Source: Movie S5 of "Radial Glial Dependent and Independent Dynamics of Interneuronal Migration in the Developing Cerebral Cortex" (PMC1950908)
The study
The authors film genetically labelled interneurons and radial glia together in living slices of embryonic mouse cortex, to test what influence, if any, the radial glia have on how interneurons move.

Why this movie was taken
It is one of several examples of interneurons and radial glial processes filmed in the intermediate zone. Embryonic day 16 Dlx5/6-cre-IRES-EGFP cortex was electroporated with BLBP promoter-DsRed2, cut into 200 µm coronal slices and imaged within 24 hours on a confocal microscope (20× objective). Green: EGFP in interneurons that come from the ganglionic eminence. Red: DsRed2 in radial glia; many but not all radial glia are labelled. Single panel; the yellow arrowhead marks the interneuron of interest. Total time is 10.0 h over 51 frames, so about 12 min per frame if evenly spaced (calculated, not stated). No clock or scale bar is seen in the frames supplied, and the slice orientation is not labelled.

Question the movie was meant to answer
How does the marked interneuron move, and how, if at all, does it interact with the labelled radial glial processes?

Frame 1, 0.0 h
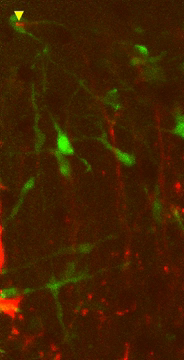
The intermediate zone of the embryonic cortex carries two populations here. Interneurons born in the ganglionic eminence express EGFP through the Dlx5/6 driver, and radial glia express DsRed2 from the BLBP promoter. Radial glia normally stretch from ventricle to pia and serve as tracks for radially migrating projection neurons. Interneurons mostly enter the cortex tangentially: a leading process extends and branches to sample the surroundings, then the nucleus and soma are pulled forward in jumps by microtubules and actomyosin. The movie asks whether contact with a glial fibre alters that cycle, by steering, pausing or turning the cell, or whether interneurons simply cross the fibres.

At the start, the interneurons look polarized for migration but share no common heading. Some lie nearly parallel to the thin, beaded glial fibres, others lie across them. Deeper in the field several processes meet in a branched figure, which could be one cell or several overlapping ones. The marked cell, at the far end of the field, points a slender process toward the neighbouring interneurons, and a short DsRed2-positive segment overlaps its soma. Another interneuron sits against a fibre, its process crossing it. These overlaps could be contact or different depths, and unlabelled glia may also be present. One frame cannot show who is moving.

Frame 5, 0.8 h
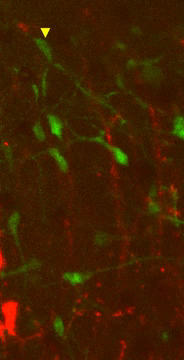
The marked interneuron completes a nucleokinetic jump. For about the first 0.4 h its soma only creeps while a small swelling sits ahead of it in the leading process. Then, within one frame interval, the soma advances to that swelling, leaving the DsRed2-positive segment behind and slowing again by 0.8 h. That segment therefore did not hold the cell. In other migrating interneurons, such a swelling carries the centrosome and Golgi, and actomyosin contraction behind the nucleus helps drive it forward (PMC4396449). Meanwhile the leading process lengthens toward the forked glial fibre, and its branching tip now overlaps it, so the fibre could be a cue or just in its path.

An interneuron beside the bright DsRed2-positive cell makes a similar, longer jump, while a fainter one travels the opposite way, across a faint fibre's line. The interneuron against the forked fibre hardly advances but reshapes its branches. The branched figure deeper in the field comes apart into several cells that move off separately, so it was not one branched neuron.

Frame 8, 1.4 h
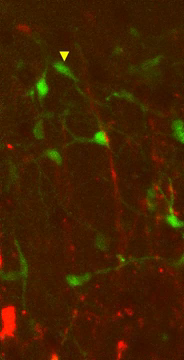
The marked interneuron completes a second nucleokinetic jump. Its soma stays put until 1.0 h behind a swelling in the leading process, advances into it by 1.2 h, then compacts by 1.4 h as the rear is drawn in. Meanwhile the leading process first reaches beyond the glial fibre; by 1.4 h its far branch has faded, and the visible shaft ends at or runs beside the fibre. This could be branch selection at a glial contact, or a branch leaving focus.

The interneuron on that fibre now advances after its slow phase: its soma deforms against the DsRed2-positive process and moves from one side of it to the other, following a leading process that already pointed across. That fits a cell crossing the fibre rather than climbing it. A neighbour beside the marked cell moves the opposite way, its soma stretching along its process before rounding up, probably as the nucleus squeezes through. No labelled fibre is evident along its route.

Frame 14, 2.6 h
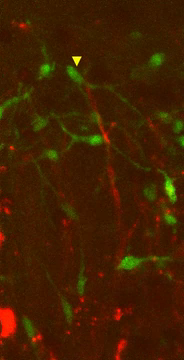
The marked interneuron shifts from jumping to re-choosing its heading. Its soma stretches toward the fibre until about 1.8 h, shortens as the rear draws in, and ends only slightly advanced. The branch that ran along the fibre thins to a faint process beside it, while by 1.8 h a new branch near the fibre grows across it. This looks like branch selection: microtubules probably stabilize the new branch before the nucleus commits. The fibre may influence the choice, but the cell is not climbing it. The new branch's far reach is uncertain because another interneuron has just left along that line, perhaps trailing a process.

The interneuron on the fibre barely moves after crossing and keeps its forked leading process, so it pauses between jumps. A fainter soma now also rests against this fibre, between the two. Deeper in the field, an interneuron whose process already lay across the fibre's line pulls its soma up to the crossing by 2.6 h. A small branched spot had sat there since about 1.2 h; it may be this cell's own swelling or part of another cell. That is nucleokinesis transverse to the glia, without a visible turn onto it.

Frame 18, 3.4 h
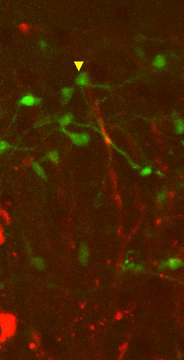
The marked interneuron is still choosing between branches, with little net travel. Its rear draws in by 3.0 h and the soma rounds up by 3.4 h beside the fibre's end. The branch across the fibre remains; its far part fades along the old line, while a faint extension now points another way, though that could be a neighbour's process. The thin process beside the fibre also persists and is easier to follow, so both options stay open.

Neighbours show branch choice ending in nucleokinesis. The interneuron that had crossed the fibre pulls its soma away toward its fork by 3.0 h, and one fork arm fades; the fainter soma resting on the fibre also jumps away from it. Another, with no obvious labelled fibre alongside, forks at 2.8 h, loses one arm, becomes dumbbell-shaped, then gathers into the forward swelling by 3.4 h, probably by actomyosin contraction behind the nucleus. Deeper, an interneuron leaves the fibre in two jumps; a branched remnant stays at the crossing, either its trailing process or a separate cell. A bright cell enters a process that crosses the fibre. Labelled fibres are met, yet these somata move across or away from them.

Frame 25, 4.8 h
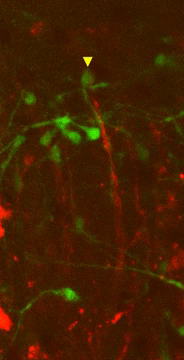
The marked interneuron is resolving its branch choice, now in favour of the glial fibre. The branch across the fibre shortens to a stub beside the soma, a small swelling near its end drawing back between 3.6 and 4.0 h. The thin process beside the DsRed2-positive fibre thickens from 4.4 h and the soma tapers into it. The fibre-parallel process is probably becoming the leading process, perhaps stabilized by adhesion to the glia, but the nucleus has hardly moved. Part of the lost branch may have belonged to a neighbour.

The bright interneuron does the opposite. It jumps onto the fibre between 3.8 and 4.0 h, shifts slightly along it, then crosses by 4.8 h, following a leading process already laid across. The fibre may briefly slow a cell without capturing it.

Deeper, a soma gathers out of the branched remnant at the fibre, which was therefore another interneuron, and crosses the fibre's line behind a long, forked leading process.

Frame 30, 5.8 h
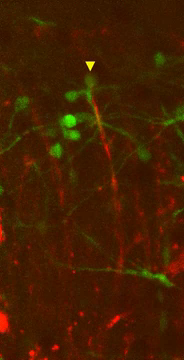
The marked interneuron has nearly finished choosing its branch, and is now preparing to move rather than moving. The stub across the fibre is lost between 5.0 and 5.2 h, while the fibre-parallel process thickens into a swelling just ahead of the soma. That swelling probably holds the centrosome and Golgi, ready to draw the nucleus in. The overlap with DsRed2 supports, but does not prove, glial contact stabilizing this process. From 5.4 h, however, a thin process leaves the fibre obliquely where the fibre-parallel one ends. If it belongs to the marked cell, its leading process follows the glia for only a short stretch; neighbours' processes also cross there. A neighbour's process reaches the swelling by 5.8 h, so some of its brightness may not be the marked cell's.

The bright interneuron leaves the fibre, slowly at first and then in a jump by 5.4 h into its leading process, where it rounds up and pauses. Another cell's process now crosses the same fibre. Deeper, one soma advances modestly behind a process laid across the fibre, while another follows its own bent leading process out of view with no labelled fibre evident alongside.

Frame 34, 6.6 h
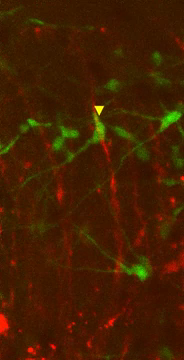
The marked interneuron now commits its nucleus to the fibre-parallel process, the closest match so far to guided movement along glia. Its soma enters the swelling by 6.2 h, narrows against the DsRed2-positive fibre at 6.4 h, then makes its largest advance and gathers on the fibre by 6.6 h, as expected if actomyosin pushes a deforming nucleus forward. The leading process does not stay on the glia: beyond the soma it bends off obliquely, thickened and with a swelling some way along it. Glial contact may therefore have guided one stretch, with an exit already prepared.

Other interneurons treat the same fibre as something to cross. The neighbour that touched the marked cell's swelling passes to its other side by 6.2 h, so it did add to that brightness. A fainter soma crosses lower down by 6.2 h, following its process across, while the bright cell stretches and apparently jumps away. Deeper, a soma compacts beside the fibre as an oblique branch strengthens and the transverse one fades, probably another branch choice.

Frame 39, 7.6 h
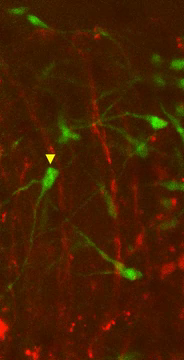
The marked interneuron takes the exit it had prepared, so glial alignment was brief. By 6.8 h its soma has left the first DsRed2-positive fibre along the oblique leading process, and the trailing process still touching the fibre has largely gone by 7.0 h. The soma then slows while the leading process forks near a second fibre. It becomes dumbbell-shaped at 7.4 h and gathers at the fork by 7.6 h, having crossed that fibre's line. This fits a nucleus squeezing into a forward swelling, probably by actomyosin contraction behind it. The soma now tapers into the newer, longer branch, which runs roughly parallel to the glia but off the fibre; the older branch persists.

Deeper, a fainter interneuron separates from the bright paused cell and moves along the first fibre from 7.0 to 7.6 h, staying within about a soma's width of it. It also slants from one side of the fibre to the other by 7.4 h, so this may be a shallow crossing rather than guidance. The bright cell itself stays paused beside the fibre with both its oblique and its transverse branch. Several neighbours' processes converge where the marked cell departed, perhaps sampling the fibre or merely crossing it.

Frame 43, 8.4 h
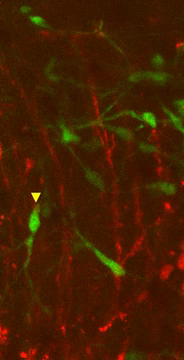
The marked interneuron settles its branch choice and completes another nucleokinetic jump. The older branch thins where it joins the soma, is a detached-looking remnant by 8.0 h and is gone by 8.2 h. The soma speeds up as that branch detaches: it advances by 8.0 h, bends and narrows into the surviving process by 8.2 h and gathers into a spindle by 8.4 h, with a new swelling ahead. Losing the competing branch may let microtubules and actomyosin act on one axis, though the two happen together. The leading process is already choosing again, with a small side branch and a far tip that is redirected and forks. Its path runs roughly parallel to the second DsRed2-positive fibre but draws away from it, so this fibre is not the track, though unlabelled glia could be.

The fainter interneuron beside the first fibre leaves it obliquely by 8.4 h behind a lengthening process, so its alignment was also brief. The bright paused interneuron loses its transverse branch and pulls its soma through the swelling waiting on that fibre, crossing the fibre's line along the oblique branch it kept.

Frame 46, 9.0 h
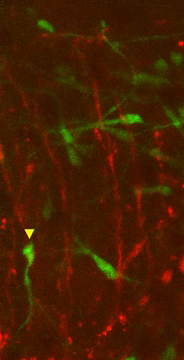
The marked interneuron completes another nucleokinetic cycle. Its soma edges toward the waiting swelling by 8.6 h, elongates into it by 8.8 h with a narrow tail behind, then draws that tail in by 9.0 h, probably by rear actomyosin contraction. The small side branch at the swelling disappears early, and a new swelling forms farther along the shaft. At the far fork, the arm angled toward the second DsRed2-positive fibre fades while the arm turning away lengthens and brightens, so the cell seems for now to favour the branch away from this fibre. From 8.8 h another DsRed2-positive segment becomes visible just behind the soma and in line with it, so a labelled glial process may lie along this route.

The fainter interneuron that left the first fibre jumps along its process by 8.8 h, then pauses beside a brighter neighbour. Another bright interneuron stretches and advances along a process already laid across the first fibre. Deeper, the crossing cell finishes its passage slowly: by 9.0 h its soma lies on the far side of the fibre with only its rear still touching, and a thin trailing process stays stretched back across.

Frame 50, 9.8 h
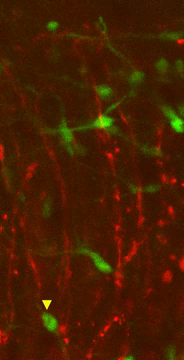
The marked interneuron reverses its branch choice, then moves into the newly favoured branch. Its soma runs quickly toward the fork by 9.2 h, leaving a small fragment of its rear behind, and gathers there by 9.4 h with both arms still present. A DsRed2-positive strand becomes clear along the stretch it has just covered, within about a soma's width of its path, and stays after the EGFP has moved on, so it is not bleed-through. The cell may therefore have run briefly along this glial process, although the strand was not visible before the cell arrived. The arm angled toward the second DsRed2-positive fibre thickens while the other shrinks to a stub and is gone by 9.6 h. The soma pauses, then jumps into the surviving arm by 9.8 h, beside DsRed2-positive spots that its tip had reached. Microtubules probably consolidated the new arm; glial contact may have helped.

The bright interneuron hauls its soma onto the first fibre along its transverse process, mostly after 9.4 h. Deeper, the cell that crossed that fibre draws clear of it as its trailing process disappears by 9.8 h. Its soma bends toward a leading process that now extends across the second fibre, so it is heading for its next crossing.

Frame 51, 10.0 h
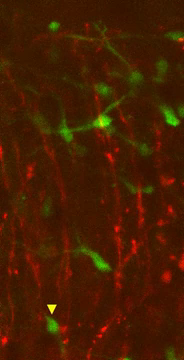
The marked interneuron is finishing its latest nucleokinetic jump. Its soma advances only a short way, and its rear narrows to a point while the body settles beside the DsRed2-positive spots, probably as rear actomyosin contraction draws in the tail. The leading process extends past the spots, so glial contact neither stops nor visibly turns the cell here.

Other interneurons keep moving transversely. One stretched across a beaded fibre shortens from the rear, with part of the cell already beyond the fibre and part still behind it. Another shortens toward a fibre its leading process has crossed, and a bright cell pulls its soma into its own thick process. The interneuron on the first fibre stays there. The deeper cell that crossed the first fibre barely moves and keeps its leading process across the second, without reversing its polarity.

Over 10 h, the marked cell's soma clearly lay along a labelled fibre only briefly, and a second alignment near 9.0–9.4 h is possible. Branch choice set its route; glial contact may sometimes have biased that choice, but unlabelled glia and differences in depth limit this conclusion.

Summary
Interneurons migrate by extending and branching a leading process, choosing a branch, then moving the nucleus into a swelling ahead, a step known elsewhere to depend on actomyosin and microtubules (PMC4396449). The marked interneuron first jumps obliquely toward a DsRed2-positive radial glial fibre (0–1.4 h). It then nearly stalls beside the fibre until 5.8 h: it grows a branch across the glia, loses it by 5.2 h, and strengthens the process lying along the fibre, from whose end an oblique process probably already leaves by 5.4 h. The soma moves along the glia at 6.2–6.6 h, then leaves obliquely by 6.8 h and passes a second fibre's line by 7.6 h. Further jumps follow, with branch changes at 8.2 and 9.2–9.6 h. From 7.6 to 9.2 h it travels roughly parallel to the glial axis, then veers toward the second fibre. A further labelled strand becomes visible along its 9.0–9.4 h path. Neighbours move in several directions, many crossing the fibres.

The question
The movie answers partly. The marked interneuron moves in jumps, nearly stops beside a fibre (1.4–5.8 h), follows it briefly (6.2–6.6 h), then leaves. Its heading changes from oblique to roughly glia-parallel, so the encounter is associated with a turn, but sustained movement along one labelled fibre is not shown. By contrast, the marked cell in the study's Movie S3 stays close to one strand for hours. The later strand leaves a second short alignment possible. Neighbours crossing the same fibre (1.4, 4.8, 6.2 and 8.0–9.0 h) show that contact does not dictate direction. The glia may steer some encounters and be merely crossed in others. One marked cell, unlabelled glia and unresolved depth prevent showing that contact caused the turn.

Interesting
1. The marked interneuron covers ground about 1.4 times as fast after its stall (5.8–10.0 h) as in its first active phase (0–1.4 h), and its largest jumps are longer. It may switch migratory state as well as direction, but the early phase holds only two jumps, so confidence is low. Many cells could be tracked in three dimensions before and after encounters, with fibres ablated locally.

2. A competing branch detaches as the soma speeds up at 8.0–8.4 h, and the transverse branch is lost about an hour before the commitment at 6.2–6.6 h. Retraction may free the nucleus to follow one axis. However, the soma also jumps to a fork at 7.6 h and at 9.2–9.4 h with both arms still present, so losing a branch is not required. Confidence is low. Centrosome and microtubule labels, with laser cutting of one branch, would test this.

3. Several interneurons gather beside the first fibre at 5.8 h, and processes meet there at 8.4–10.0 h. This could be a shared adhesive site, contact between interneurons, or simply a crowded crossing. Confidence is low. Volumetric imaging with all glia labelled, then adhesion blockade, could separate these.

